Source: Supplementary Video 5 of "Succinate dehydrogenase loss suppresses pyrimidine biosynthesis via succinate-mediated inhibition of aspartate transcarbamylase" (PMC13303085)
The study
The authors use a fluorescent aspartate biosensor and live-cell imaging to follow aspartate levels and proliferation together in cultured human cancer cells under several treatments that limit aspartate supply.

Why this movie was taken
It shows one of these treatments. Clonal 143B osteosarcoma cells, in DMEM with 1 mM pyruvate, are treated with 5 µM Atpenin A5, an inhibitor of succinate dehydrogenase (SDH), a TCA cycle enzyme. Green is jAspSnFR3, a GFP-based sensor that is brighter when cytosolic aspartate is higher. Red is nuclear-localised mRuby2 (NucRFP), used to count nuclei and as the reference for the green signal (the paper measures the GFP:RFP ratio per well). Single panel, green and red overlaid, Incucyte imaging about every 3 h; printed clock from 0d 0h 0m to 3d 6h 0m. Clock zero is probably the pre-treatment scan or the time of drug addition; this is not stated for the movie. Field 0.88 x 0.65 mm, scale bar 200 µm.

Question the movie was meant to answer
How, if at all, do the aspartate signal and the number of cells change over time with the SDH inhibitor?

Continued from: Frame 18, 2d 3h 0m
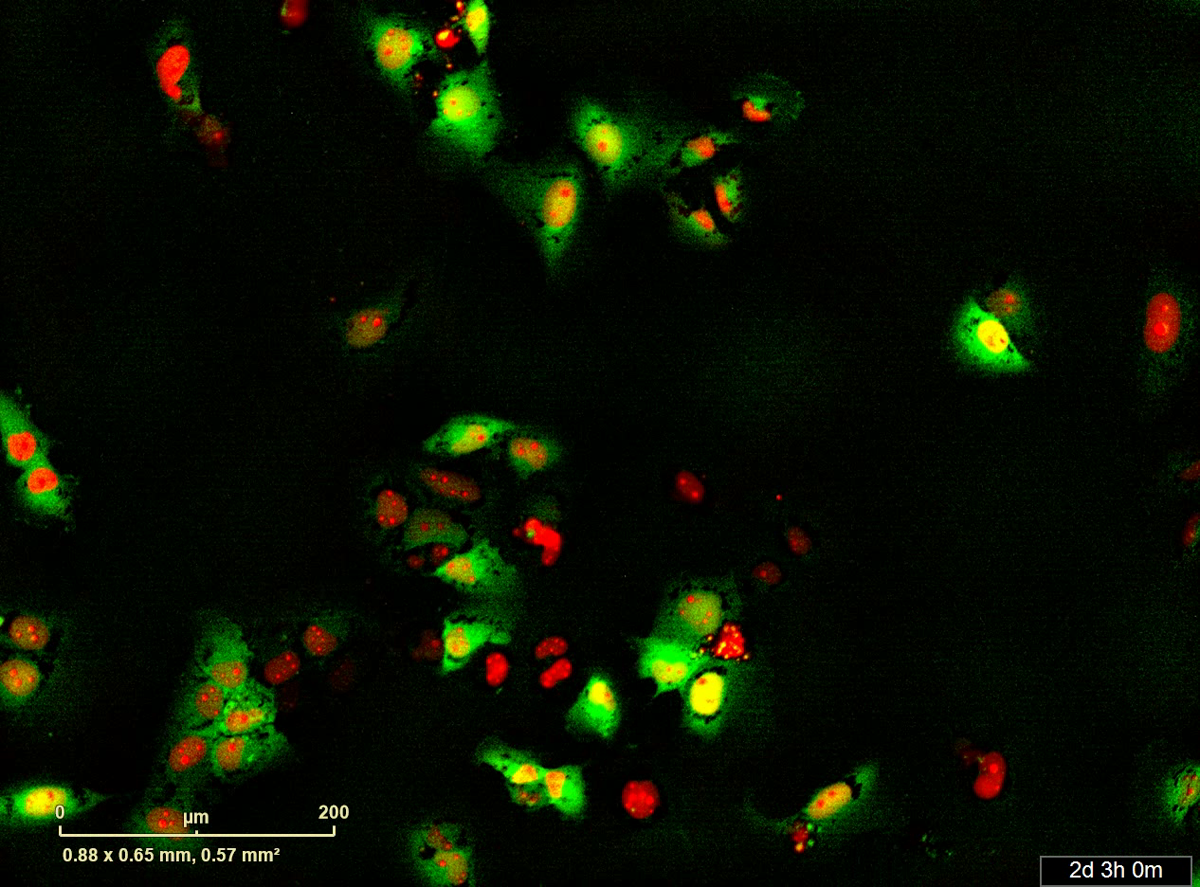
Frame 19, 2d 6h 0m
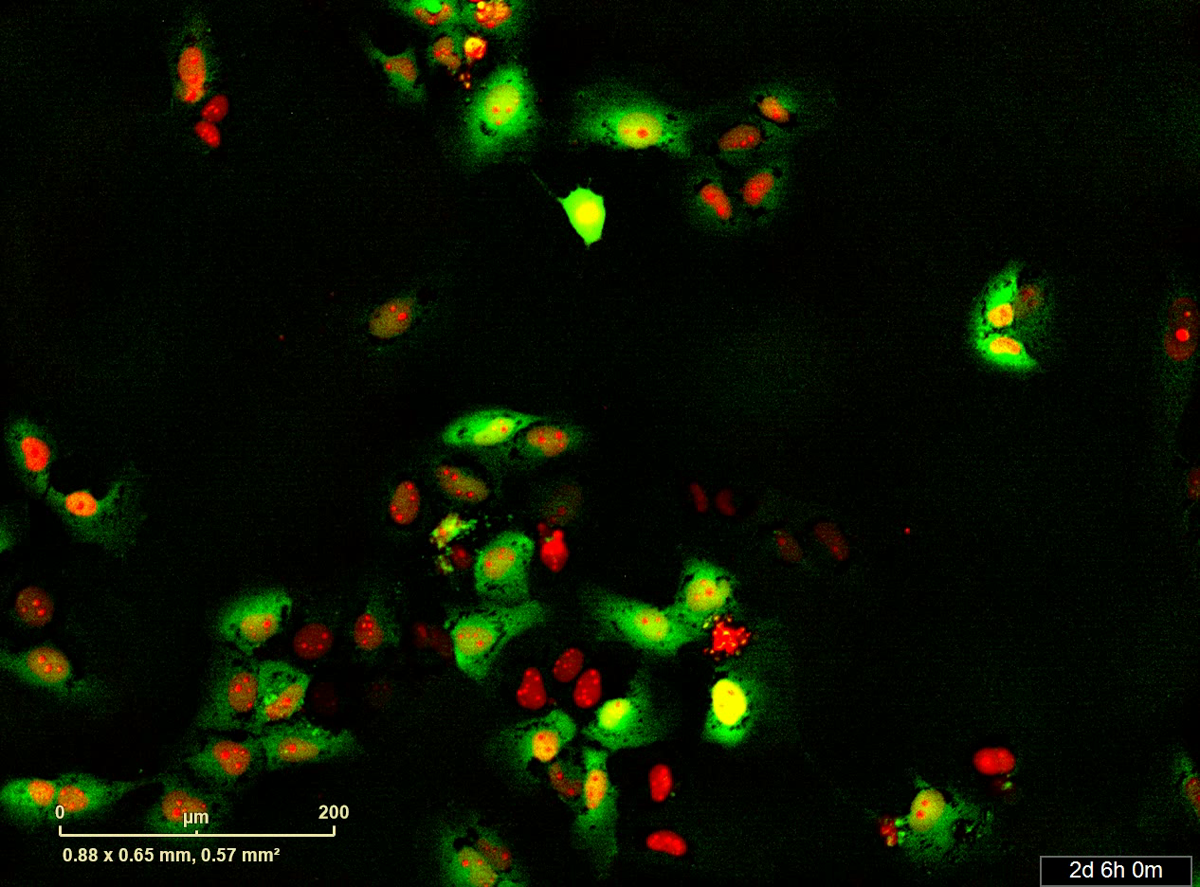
Proliferation is gathering pace in Atpenin A5: the division burst continues and nuclei now number about 65, so births are finally outrunning deaths. The jAspSnFR3-bright cell of the right-hand pair is replaced by two small adjacent cells, and the elongated cell at the lower left now holds two nuclei. Two nuclei with almost no surrounding sensor, one right of the central colony and one large, round one below it, also give way to pairs. In the isolated pair at upper left, the lobed lower nucleus, diffuse 3 h ago, is now two small, smooth nuclei, so even that misshapen cell divided. These divisions strengthen the view that weak signal in such cells reflects low sensor expression rather than aspartate too low for division.

Earlier daughters respread and some move apart. Sensor dims in the left-edge pair and upper-right group, probably mainly because they flatten, though biosynthesis could also draw aspartate down. In contrast, a spread cell near the top contracts and brightens, trailing a thin process; it may be entering mitosis or dying.

Death persists: a dim colony cell is replaced by ragged, sensor-positive fragments. The very bright undivided cell beside the apoptotic cluster still shows no mitosis.

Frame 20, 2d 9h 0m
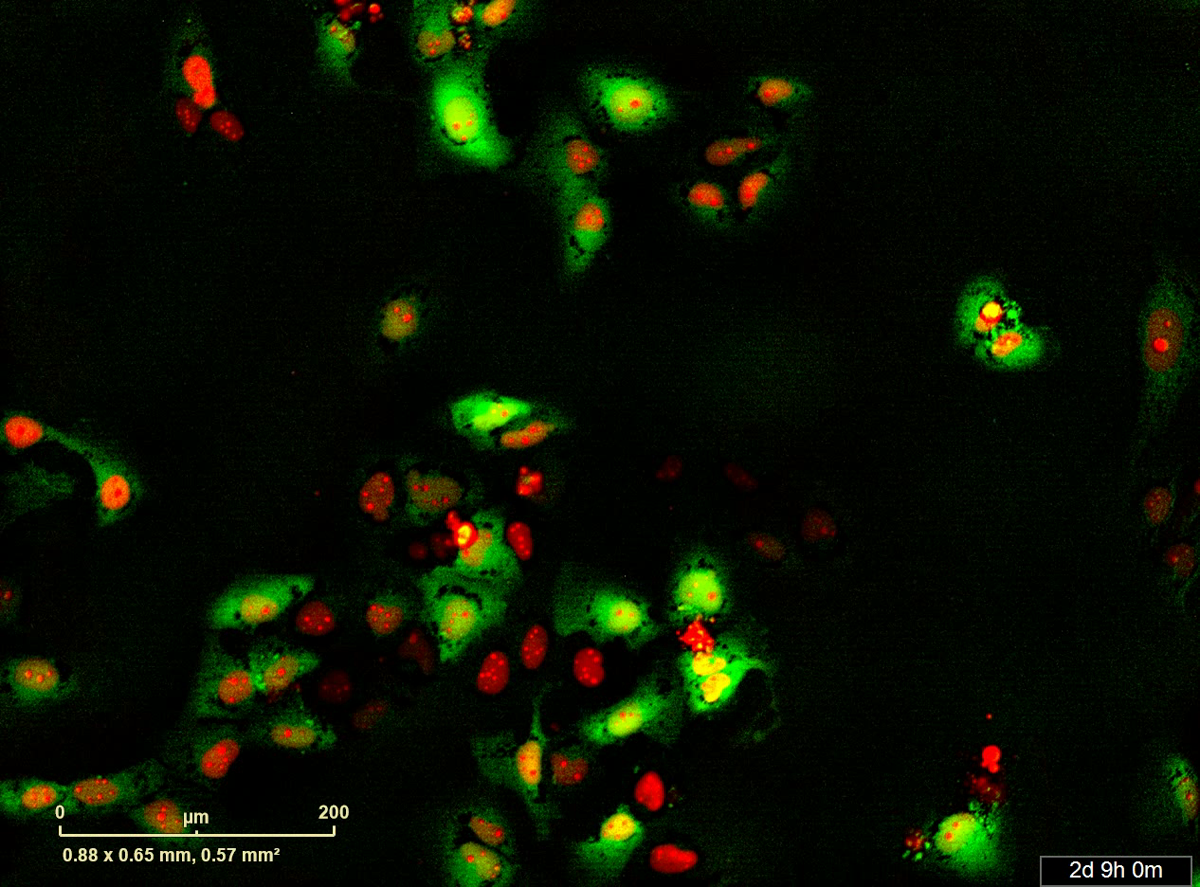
Division continues in Atpenin A5, and two cells left open earlier have now completed nuclear division. The contracted cell with the thin process near the top has become two spread cells with smooth nuclei, so it was in mitosis, not dying. Its intense jAspSnFR3 signal falls to a moderate level in the daughters, suggesting that much of that brightness came from rounding. The very bright cell beside the apoptotic cluster, long undivided, is replaced by two nuclei pressed together; it is probably newly divided, though incomplete cytokinesis is possible.

The other sensor-bright cells stay bright while spread and crawling, consistent with a sustained aspartate pool.

Death limits the gain: at the lower right, an intact, NucRFP-bright nucleus shrinks and breaks up. In the right-hand trio, the dim nucleus disappears and a condensed body sits against a neighbour, probably its remains. Visible nuclei number about 65 to 70, so births only modestly exceed losses.

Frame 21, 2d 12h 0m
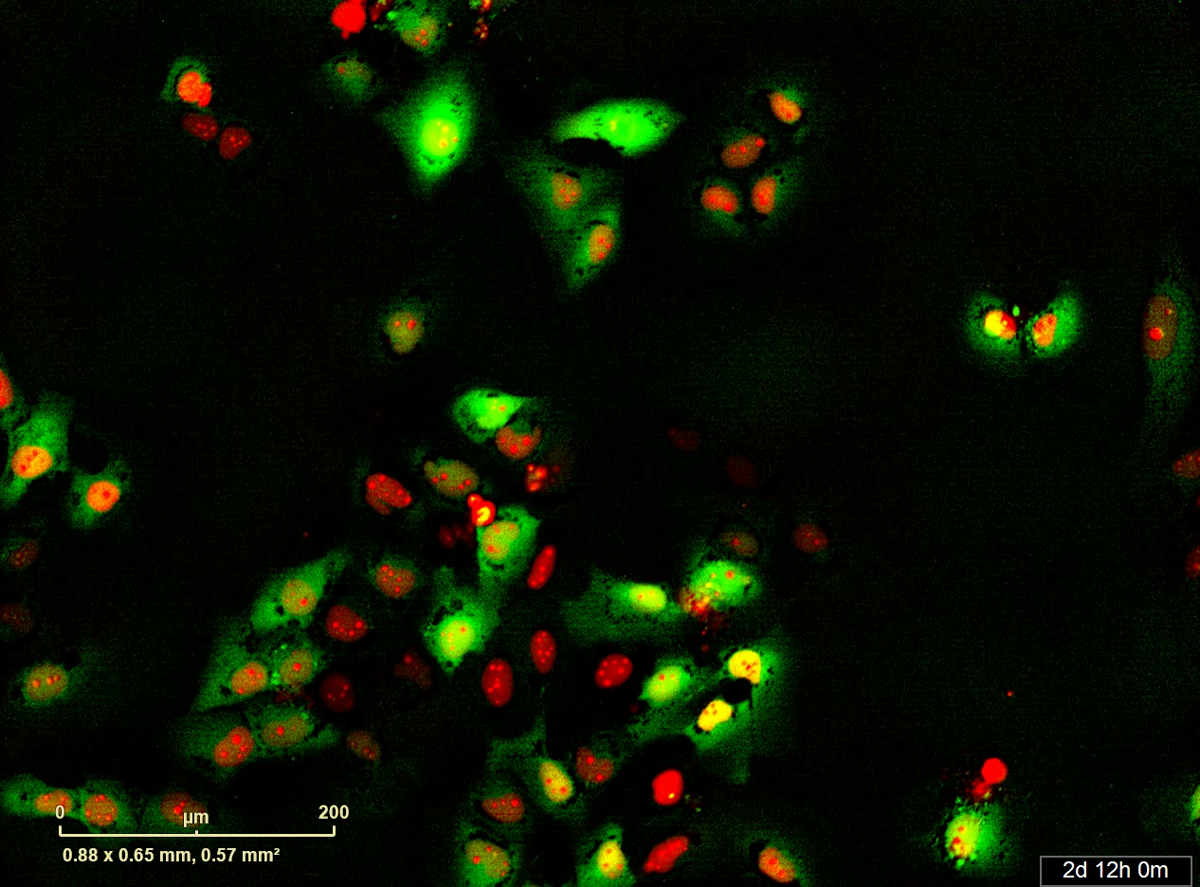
The division burst eases while the aspartate pool holds: cells born earlier flatten and separate, but mitosis has not stopped. Near the top, a sensor-bright cell has lost its nuclear outline and its NucRFP lies in two thin parallel bands, most consistent with anaphase. It is contracting little as it divides, so mitoses in spread cells are easily missed. The paired nuclei beside the apoptotic cluster are now smooth and pull apart, and their cytoplasm spreads into a thin sheet. This favours completed division, though no boundary between daughters is resolved. Their cytoplasmic jAspSnFR3 dims, probably mainly from flattening. The compact right-hand pair also splits into two separate cells.

The spread, motile cells near the top keep strong sensor signal, consistent with a sustained aspartate pool in the inhibitor. One central colony cell contracts and brightens around a smooth nucleus, but its thickness alone could raise the signal.

The apoptotic cluster loosens against its bright neighbour, which may be engulfing debris. At the lower right, debris from a dead neighbour overlies a sensor-bright cell, whose nucleus remains visible, so patchiness there need not mean death. Nuclei remain near 65 to 70.

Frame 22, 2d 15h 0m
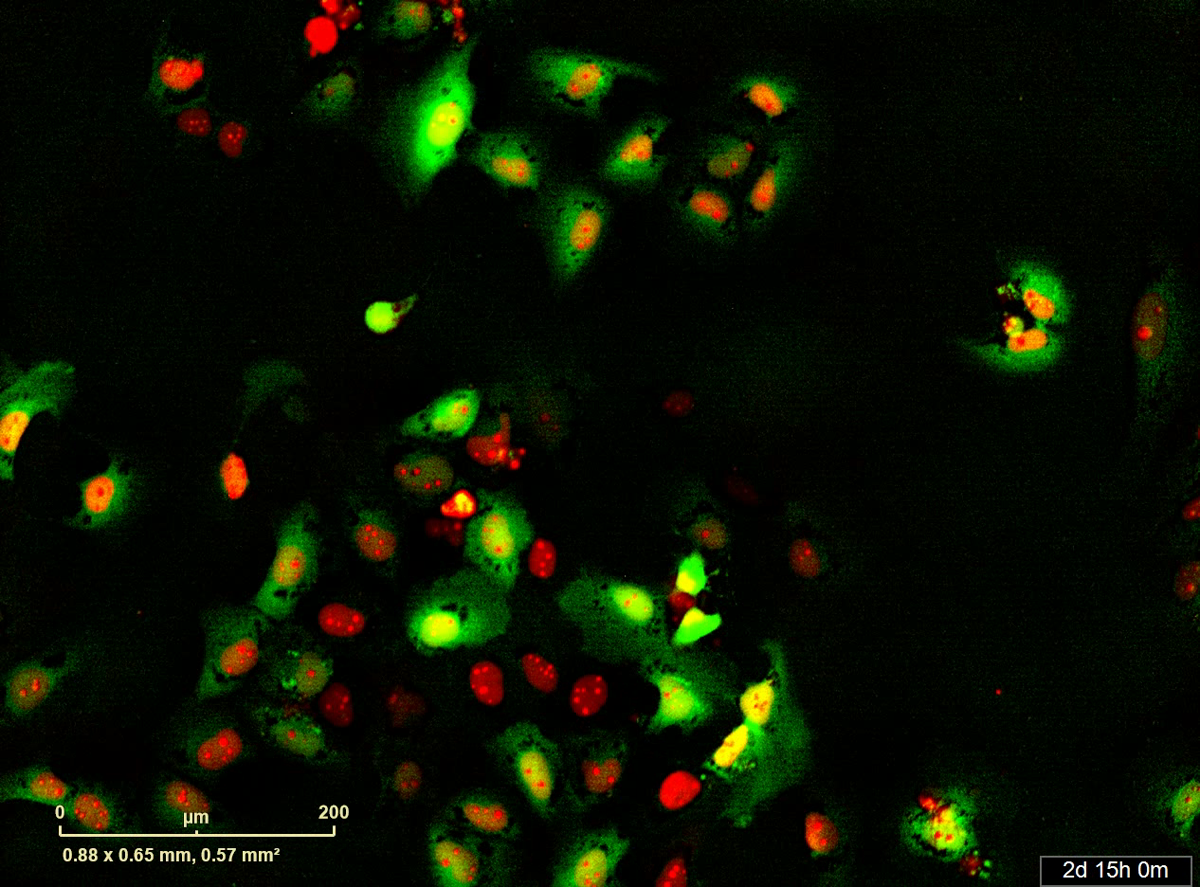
Division continues in Atpenin A5, with cells that had regained aspartate signal again producing daughters. The sensor-bright cell beside the apoptotic cluster is replaced by two compact cells on either side of the debris, most consistent with a recent division. Near the top, the cell in apparent anaphase 3 h ago is now two separate cells with smooth nuclei. Those daughters show weaker jAspSnFR3, perhaps because they are thinner or drawing on aspartate for growth. Other spread cells keep strong signal, so the recovery persists.

The contracted cell in the central colony respreads without dividing. The isolated cell above that colony shrinks into a bright ball with a thin tail; it could be mitotic or dying, and its sensor intensity is not evidence of more aspartate.

At the lower right, beaded debris presses more closely over the sensor-bright cell, whose nucleus and nucleoli remain visible beneath it. That cell is probably alive and may be taking up remains of its dead neighbour. Visible nuclei remain near 65 to 70, so ongoing loss still limits growth.

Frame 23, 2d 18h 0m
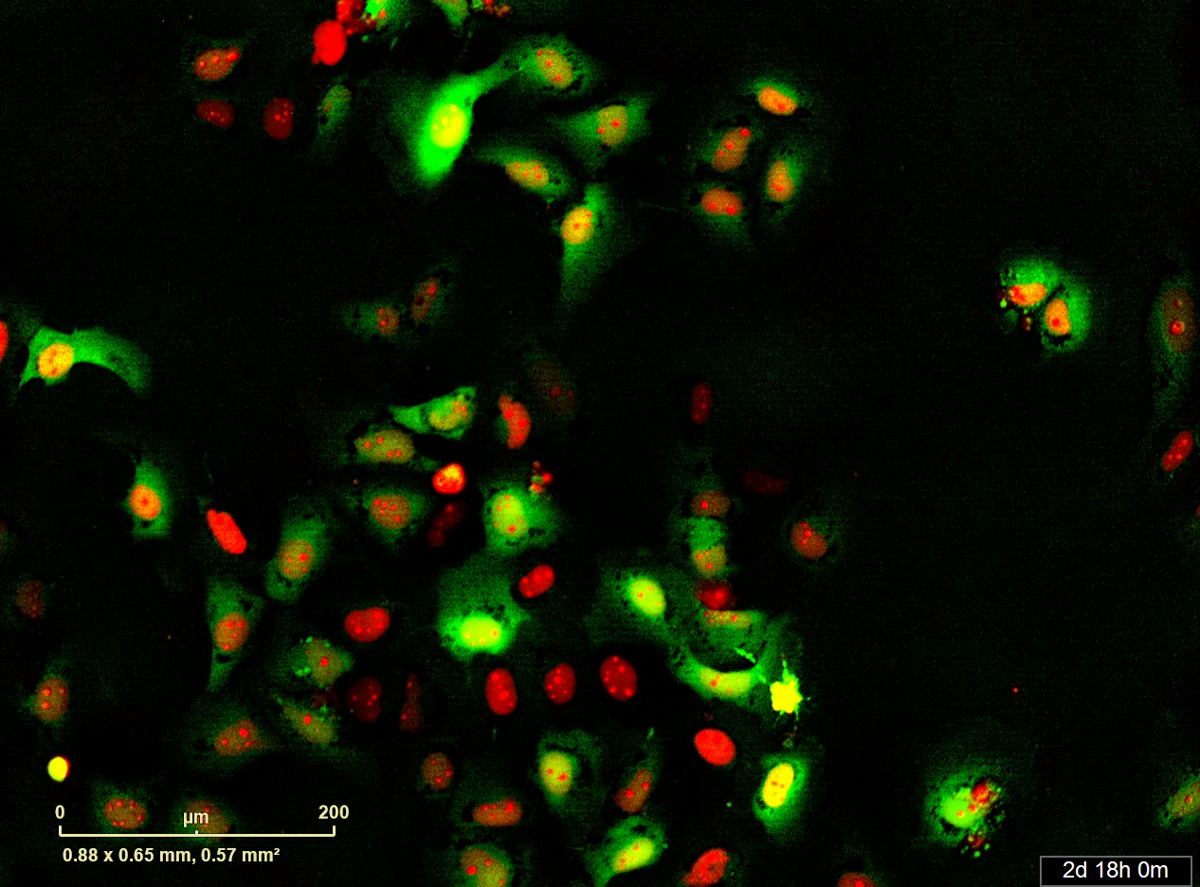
Cells with restored aspartate signal continue to divide, and earlier daughters return to a spread state. The isolated bright ball above the colony, left open as mitotic or dying, has become two small, smooth nuclei in separate cells, so it most likely divided. The two compact cells at the right of the colony respread on either side of a small, rounded NucRFP-positive body, probably what remains of the apoptotic cluster. Their jAspSnFR3 drops to a moderate level as they flatten, so their earlier intensity mainly reflected thickness. Other spread cells keep strong sensor signal, consistent with a sustained aspartate pool in the inhibitor.

Losses probably continue. The thin-sheet pair that arose from the nuclear division at 2d 9h has separated, and one sister contracts into a spiky, intense body. Only 9 h later, a second mitosis is unlikely, so death is likelier. A compact bright body at the lower left could be mitotic or dying. One ragged colony nucleus now has a smooth crescent outline, with beads lying apart, so some of that debris was probably a neighbour's. Nuclei remain near 65 to 70.

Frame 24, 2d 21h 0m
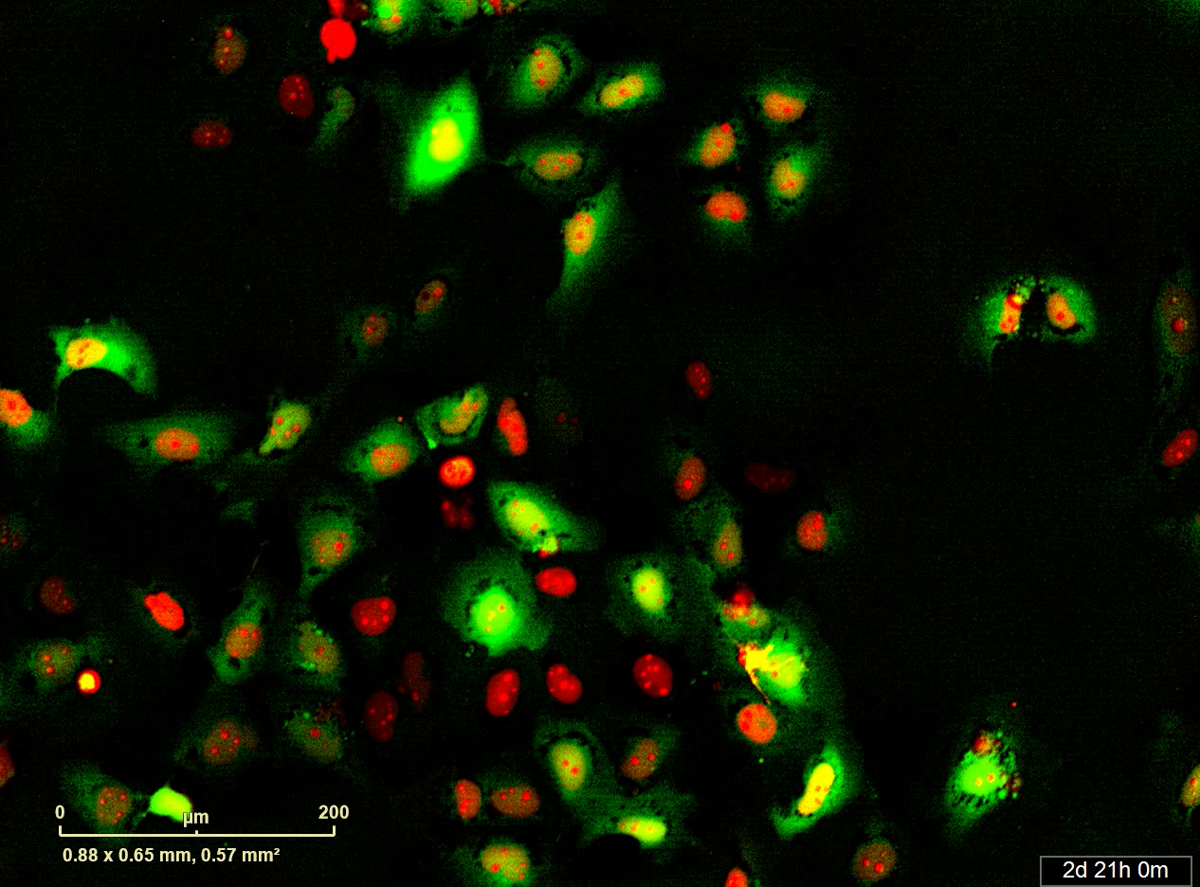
The population with restored aspartate signal is in a quieter interval: I see no clear new division, while cells crawl and spread and losses continue, so nuclei stay near 70. Strong jAspSnFR3 persists in spread cells near the top and in the central colony, which argues for a sustained aspartate pool in the inhibitor.

The spiky sister collapses into an intense streak with NucRFP fragments against a neighbour, supporting death. The compact lower-left body drifts without respreading, its nuclear signal condensed, so it too is probably dead. A dim colony nucleus becomes more lobed and may be breaking up. Near the lower-left body, a cell newly contracts and brightens; mitosis and death both remain possible.

The right-hand daughters pull apart, one carrying the debris. At the lower right, a smooth nucleus with nucleoli stands clear in sensor-filled cytoplasm, with fragments at its edge, so this live cell may be engulfing a dead neighbour.

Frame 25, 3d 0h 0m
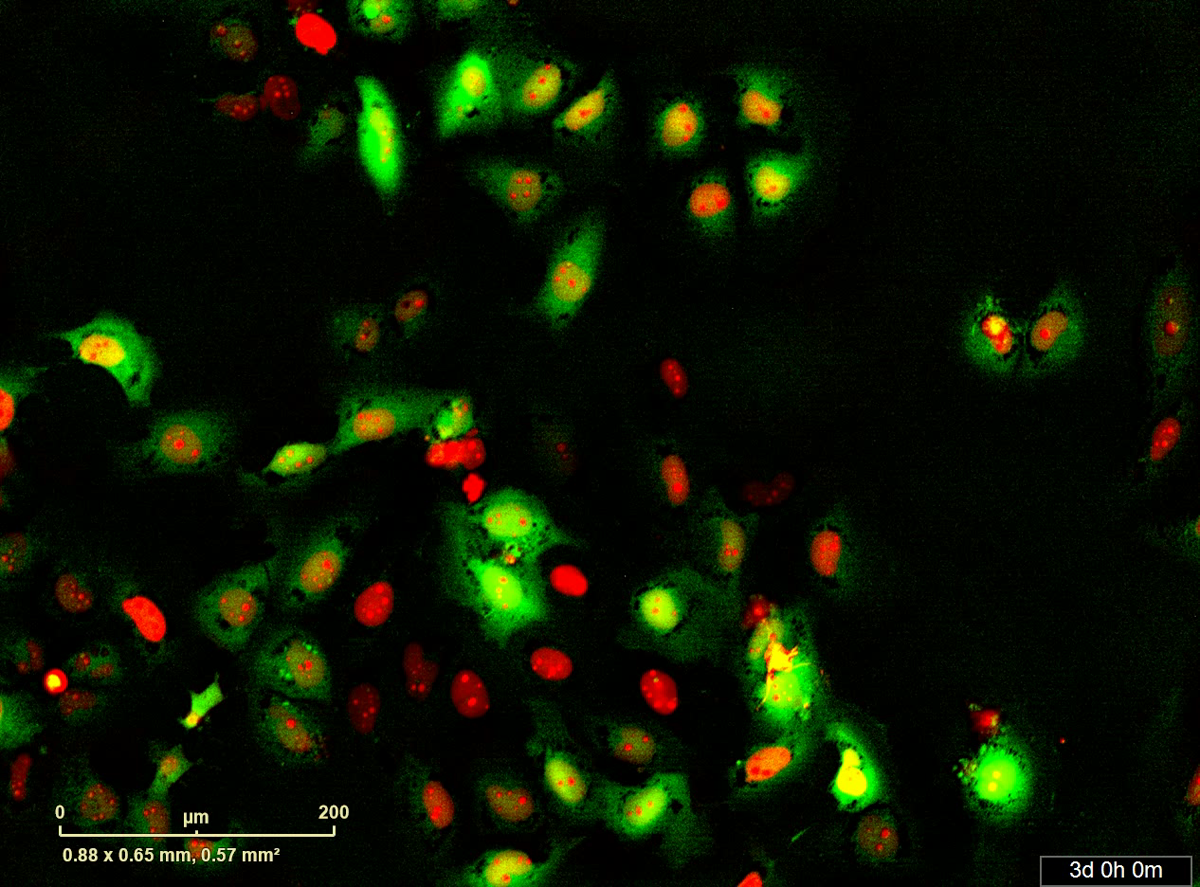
Cells with sustained aspartate signal keep dividing in Atpenin A5, while losses continue. The large, jAspSnFR3-bright spread cell near the top is replaced by two separate cells with their own nuclei, probably its daughters, although one could be an incoming neighbour. Both are dimmer than the parent, probably because each is smaller or thinner. Strong sensor persists in other spread cells, so I see no sign of a second collapse.

In the central colony, two NucRFP-bright nuclei bunch into a lobed clump, the ragged one below appears condensed and brighter, and an adjacent sensor-filled cell shrinks. Death is likely for the ragged cell; the clump may be dying or crowded cells.

The contracted lower-left cell is gone; two small, intense bodies, one spiky, and extra nuclei lie nearby, so division and death both remain possible. At the lower right, fragments now sit mostly outside the smooth, more rounded cell, weakening my engulfment idea. The lobed dim nucleus persists intact. Nuclei number roughly 70 to 75, some probably arriving from the left edge.

